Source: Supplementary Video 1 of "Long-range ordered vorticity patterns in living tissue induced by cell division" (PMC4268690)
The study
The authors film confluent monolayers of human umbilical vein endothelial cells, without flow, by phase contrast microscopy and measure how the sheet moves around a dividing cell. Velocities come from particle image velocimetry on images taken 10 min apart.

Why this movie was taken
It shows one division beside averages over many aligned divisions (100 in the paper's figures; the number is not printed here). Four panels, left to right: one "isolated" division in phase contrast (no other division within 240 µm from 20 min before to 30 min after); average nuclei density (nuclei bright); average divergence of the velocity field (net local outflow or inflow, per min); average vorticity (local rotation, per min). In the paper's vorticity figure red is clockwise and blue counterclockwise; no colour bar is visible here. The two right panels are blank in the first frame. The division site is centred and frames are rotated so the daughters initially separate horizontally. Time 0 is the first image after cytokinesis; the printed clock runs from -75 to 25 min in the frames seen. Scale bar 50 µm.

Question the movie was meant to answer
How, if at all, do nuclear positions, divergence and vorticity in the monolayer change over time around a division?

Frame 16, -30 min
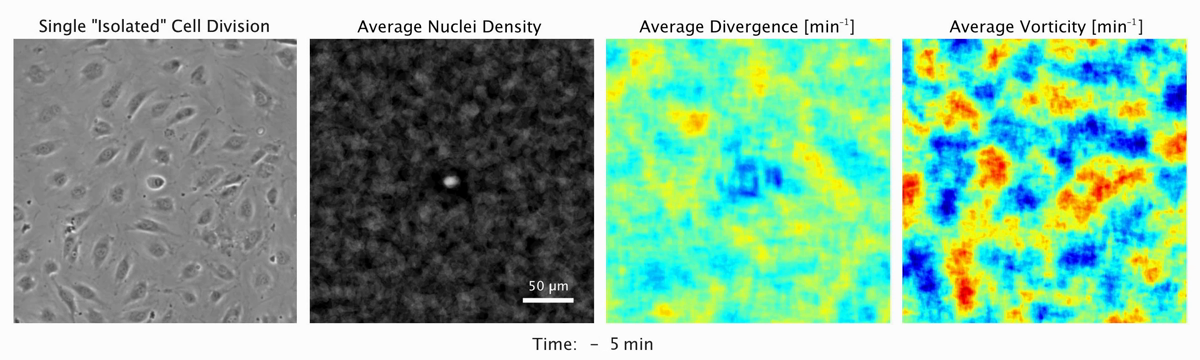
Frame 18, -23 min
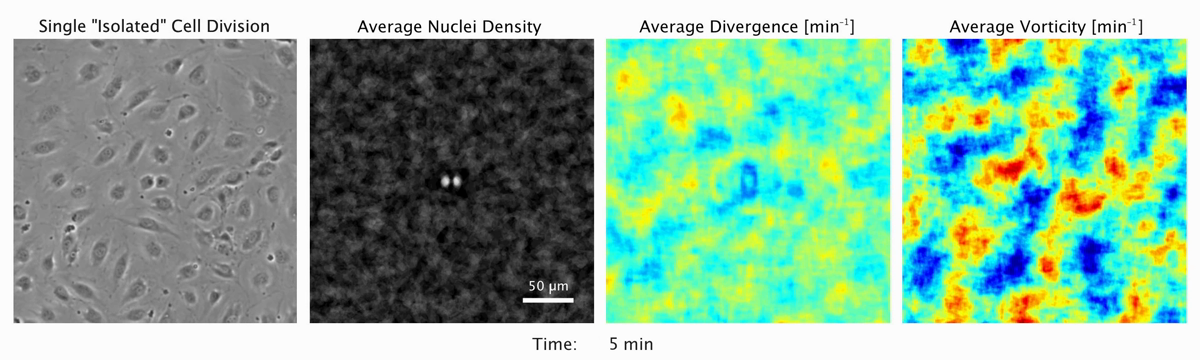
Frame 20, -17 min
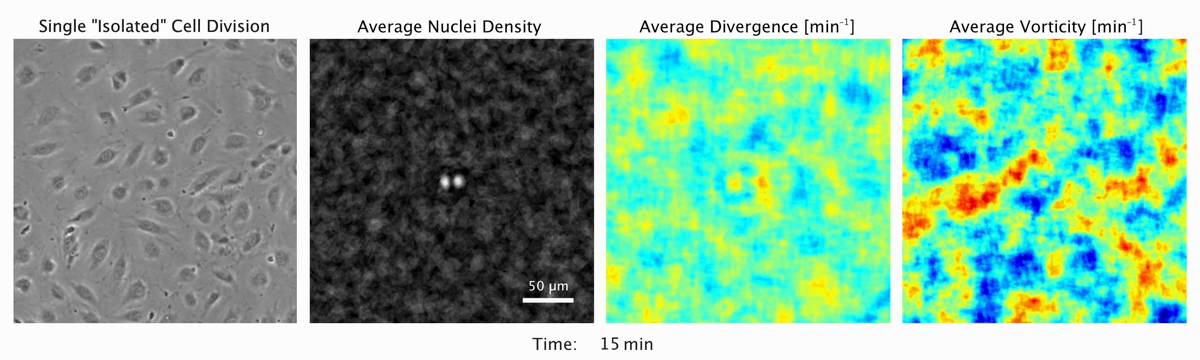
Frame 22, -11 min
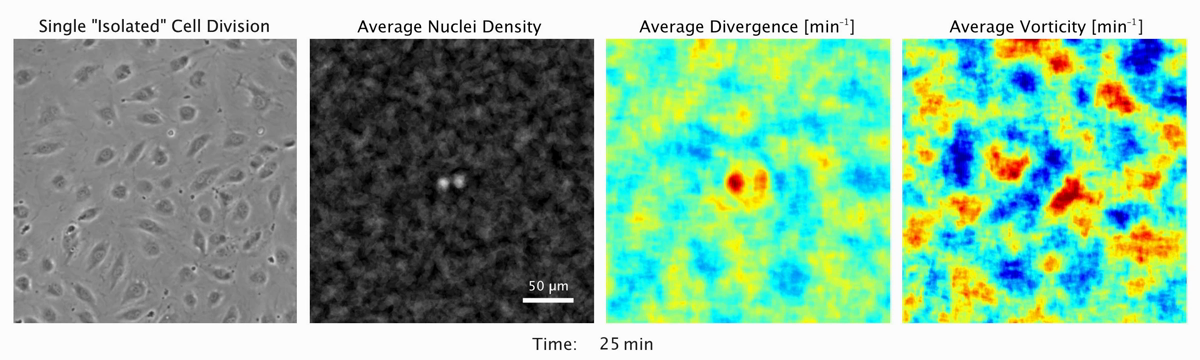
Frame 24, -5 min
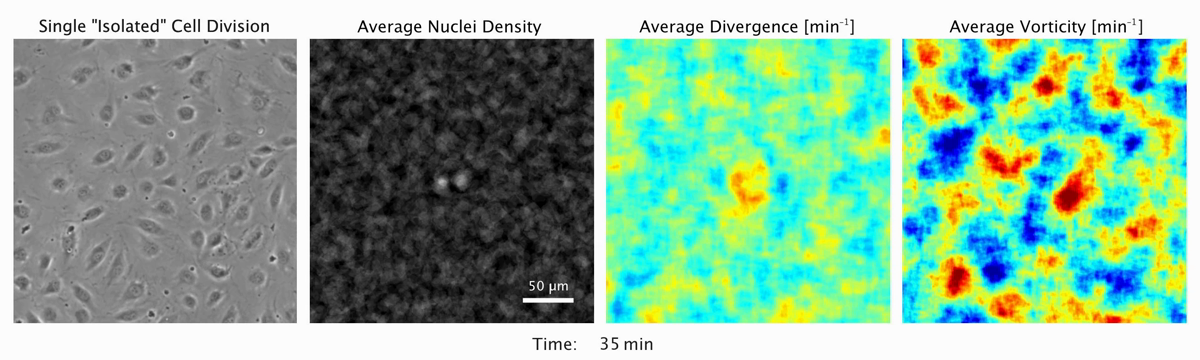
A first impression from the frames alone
A possible second shell of counter-rotating vortices outside the four inner ones. The notes treated the distant patches as background. In the 5 and 25 min maps, however, many lie just outside an inner patch and have the opposite sign. At 25 min the outer left-hand patches and the one outside the lower-right inner vortex are clearly reversed, and the upper-right one is only roughly placed. At 5 min a similar alternation surrounds the site. If real, one division organises rotation over several cell diameters through junctional coupling, farther than the ~50 µm reach given in the summary. Choosing patches by eye in a noisy map is the main weakness, and the 15 min map does not show it clearly.

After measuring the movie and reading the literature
Outer swirl ring not separable from background
When a blood-vessel lining cell divides, four swirls form close around it in the averaged maps, but the second ring of opposite swirls farther out, which the source paper itself reports, could not be told apart from ordinary background swirling in the three maps of this one movie that we tested.

First, the limits. The decisive test, independent halves of the divisions, cannot be run: there is one movie, showing averages in colour without a scale. Everything below rests on three vorticity maps (5, 15, 25 min), compared mainly with seven pre-division ones.

When an endothelial cell divides in a confluent sheet, its daughters push apart, and neighbours should turn in four alternating swirls. The first reader saw a second, reversed shell at 70-85 µm. This is the source paper's own main claim: eight pairs at 80 µm and more at 120 µm (Figs 3 and 5).

Reversed patches exist. At 25 min all four inner swirls have one outside, two of them faint; at 5 and 15 min only one of four does. In total that is 6 of 12, while random patches in random directions give 57-61%. The sheet swirls with a cell-sized length scale, so a neighbour of opposite sign is common before and after division.

On the reader's refuting test, sin(2θ) about the division axis, the inner ring exceeds the pre-division random-point limit in 3 of 3 maps, and the stricter post-division limit in 2 of 3. The 65-90 µm ring exceeds neither in any map and changes sign. Artificial shells show what this can detect: amplitude 0.3 is found in at least 6 of 7 maps, 0.2 in 3 of 7, 0.1 in none. So a shell about as strong as the inner ring's weakest reading is unlikely, but a weak one is not excluded.

The paper's eight-fold ring is within the share limit in 3 of 3 maps, though an artificial one of 0.2 is found in 7 of 7. Against this reading, its amplitude passes the limit at 15 min; spread at 60-90 µm is high at 5 min; and spread beyond 90 µm rises from 25 min on, which display scaling may or may not explain.

The paper may be right: it had raw fields and controls that look flat. But its 129 averages reuse the same divisions, and its ring peaks look mirror-even, which a mirror-symmetric division should not produce (inference).

Later work sharing authors saw only primary vortices around dividing breast cancer cells; corneal sheet swirls were explained by uncoordinated motility. Neither tests endothelium.

Verdict: inner quadrupole seen; outer shell not demonstrated here; junctional coupling untested. The finding is already in print.

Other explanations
1. A real division-driven second shell, as the paper claims: about 25%. For: S8 controls without division look flat; the continuum model gives shells (Fig. 3c,d); alternative rotations keep a pattern (S6); the points listed against the best explanation. Against: 0 of 3 maps beyond the sin(2θ) limit; 0 of 3 beyond the eight-fold share limit although an injected ring of 0.2 is found in 7 of 7. Read by eye, Fig. 5b's measured peaks lie near 0, ±45, ±90 and ±135 degrees, an arrangement even under mirror reflection, whereas vorticity from a mirror-symmetric division should be odd (inference; the simulated curve 5e looks roughly odd). The 129 averages are alternative rotations of the same divisions, not independent, and a half-turn choice should suppress odd modes (inference). S8 is n=30; the movie's pre-division maps are not flat relative to its later ones. If scales are comparable the two conflict; no colour bar is shown, so this is unproven.
2. Smoothing or PIV artefact as the sole cause: about 5%. Vorticity is circulation over a cell-sized disc, and velocities exist mainly at nuclei (S9 legend and Fig. 1), so patch size and side-lobes may be imposed. It may well contribute to the background.
3. Display autoscaling per map cannot be excluded, since extremes near ±1 occur in 16 of 16 maps. It would weaken comparisons of spread and signed amplitude between maps, but not shares, symmetry or inner-to-outer ratios within a map.

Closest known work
PMC4268690 (opened; source and nearest): same cells and data, same claim of secondary vortices at 80 µm; it describes eight pairs rather than a reversed quadrupole. Nothing remains new in the first reader's finding; what is left is only our doubt about the outer ring in this movie.
PMC5338316 (opened, passages; shares authors Tarp, Mathiesen and Oddershede): averages of at least 30 aligned divisions in breast cancer monolayers show only primary vortices, about one cell diameter, gone about 6 min after division; it contrasts this with the endothelial result and suggests weaker adhesion.
PMC7075903 (opened, passages): swirl-like correlations in corneal epithelial sheets are explained by uncoordinated motility plus sheet elasticity, and typical division rates do not noticeably change them. It does not align on divisions and is not endothelial.

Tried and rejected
Split-half test: impossible, only averages are shown. Pixel correlation with Fig. 3a and S7A: figure files are not in the sandbox, compared by eye only. Sign change with radius in sin(2θ): positive at 90-135 µm but already so at -75 min. At 120 µm the eight-fold share is 0.19, 0.17 and 0.10 at 5, 15 and 25 min but 0.15 at -35 min; no random-point null fits in the frame there. Centre shifts of 6 px and axis tilts of 10 degrees leave the 65-90 µm value between -0.10 and +0.12. Comparing S10 phases with Fig. 5: dropped, since even the primary ring's peaks differ in angle by eye. The inner sin(2θ) term is already -0.28 at -25 min and -0.33 at -5 min; not pursued.
Corrected from the first draft: all four patches, not two, are reversed at 25 min by the 0.2 threshold; the eight-fold amplitude at 15 min exceeds its limit.

